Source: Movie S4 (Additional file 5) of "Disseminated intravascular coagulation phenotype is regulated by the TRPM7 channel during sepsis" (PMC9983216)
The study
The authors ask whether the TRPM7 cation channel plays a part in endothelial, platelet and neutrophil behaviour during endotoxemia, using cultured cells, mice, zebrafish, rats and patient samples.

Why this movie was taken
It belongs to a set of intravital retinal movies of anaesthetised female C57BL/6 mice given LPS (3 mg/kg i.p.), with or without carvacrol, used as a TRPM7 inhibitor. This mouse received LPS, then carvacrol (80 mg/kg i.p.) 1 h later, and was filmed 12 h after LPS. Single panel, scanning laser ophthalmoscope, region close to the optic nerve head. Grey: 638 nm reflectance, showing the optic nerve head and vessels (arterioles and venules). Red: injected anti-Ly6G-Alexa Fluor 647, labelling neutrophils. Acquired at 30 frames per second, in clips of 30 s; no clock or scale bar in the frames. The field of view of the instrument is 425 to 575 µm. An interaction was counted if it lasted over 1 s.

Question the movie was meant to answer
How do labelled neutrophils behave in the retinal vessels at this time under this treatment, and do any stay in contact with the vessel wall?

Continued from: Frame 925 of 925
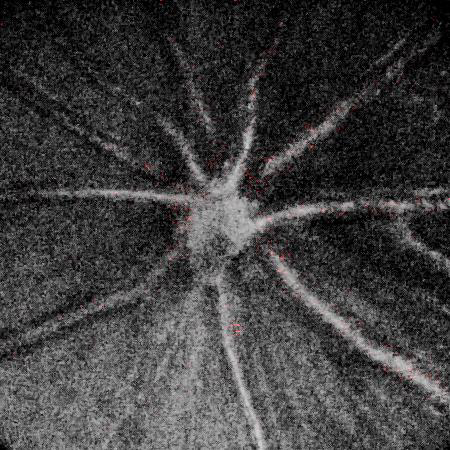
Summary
In endotoxemia, activated endothelium can tether passing neutrophils; selectins usually support rolling and integrins firm arrest. Twelve hours after LPS, these retinal vessels still carry neutrophils in flow, seen as signals lasting about 0.1 s on several trunks (for example at 13.3 and 17.6 s). Only a few cells are slowed, and vessel walls are never lined with neutrophils.

One Ly6G-labelled neutrophil, already at the edge of a vessel at 0 s, rolls toward the disc at about 3–4 µm/s, slows to about 1 µm/s near 10 s, moves on, then fades at the disc margin by about 15 s. A second appears abruptly farther out at 11.6 s, probably captured from flow, and follows the same path. It slows from 12–14 to 2–3 µm/s, then speeds up to 12–13 µm/s before fading within a few micrometres of the first cell's end point at about 30.4 s. Travel toward the disc suggests a venule.

A dim signal below the disc stays at one offset from its vessel for the whole 30.8 s. Another dim signal switches on at the opposite disc margin at about 22.1 s and is held there for about 2 s.

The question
The movie answers this partly. Most neutrophil signals are brief, but two cells clearly exceed the 1 s criterion: one for about 15 s (frames 1–451), the other for about 18.8 s (349 to about 913). Both behave as slow rollers, and neither visibly arrests. The margin signal (about 665–730) probably also qualifies. The dim signal below the disc is the only candidate for stable adhesion, but it could lie in tissue. Faint Ly6G label outlines the vessel's lumen, and both rollers follow its edge, so wall contact is likely, although depth is not resolved.

The companion LPS-only clip at 12 h, from a different-looking eye, shows many more neutrophils rolling toward the disc: about eight strong cells per frame against one here, at overlapping speeds. That fits fewer captures under carvacrol, but one clip per group cannot establish an effect.

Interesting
Both rollers follow one wall and vanish at one point, yet over the last 35 µm the second travels two to four times faster than the first. Location alone therefore does not set the pace; the cells' bonds or the flow must differ. I am confident of the difference, less so of its cause. Simultaneous flow measurement and blocking selectins or LFA-1 would separate these. Ly6G antibodies can themselves attenuate β2-integrin-dependent migration (PMC8302578), so another neutrophil label is a needed control.

The shared vanishing point suggests a venule dipping into the nerve head. Angiography with depth sections would test it.

The stationary dim signal could be an arrested neutrophil, one lodged in a small vessel, or one in tissue. A passing cell at about 21.7 s heads toward it, which suggests a small vessel there. The companion 3 h clip, apparently of the same eye, shows no such spot, which makes fixed autofluorescence less likely. My confidence that it is a neutrophil is moderate. Imaging before antibody injection, a plasma dye with depth sections, and longer filming would decide.

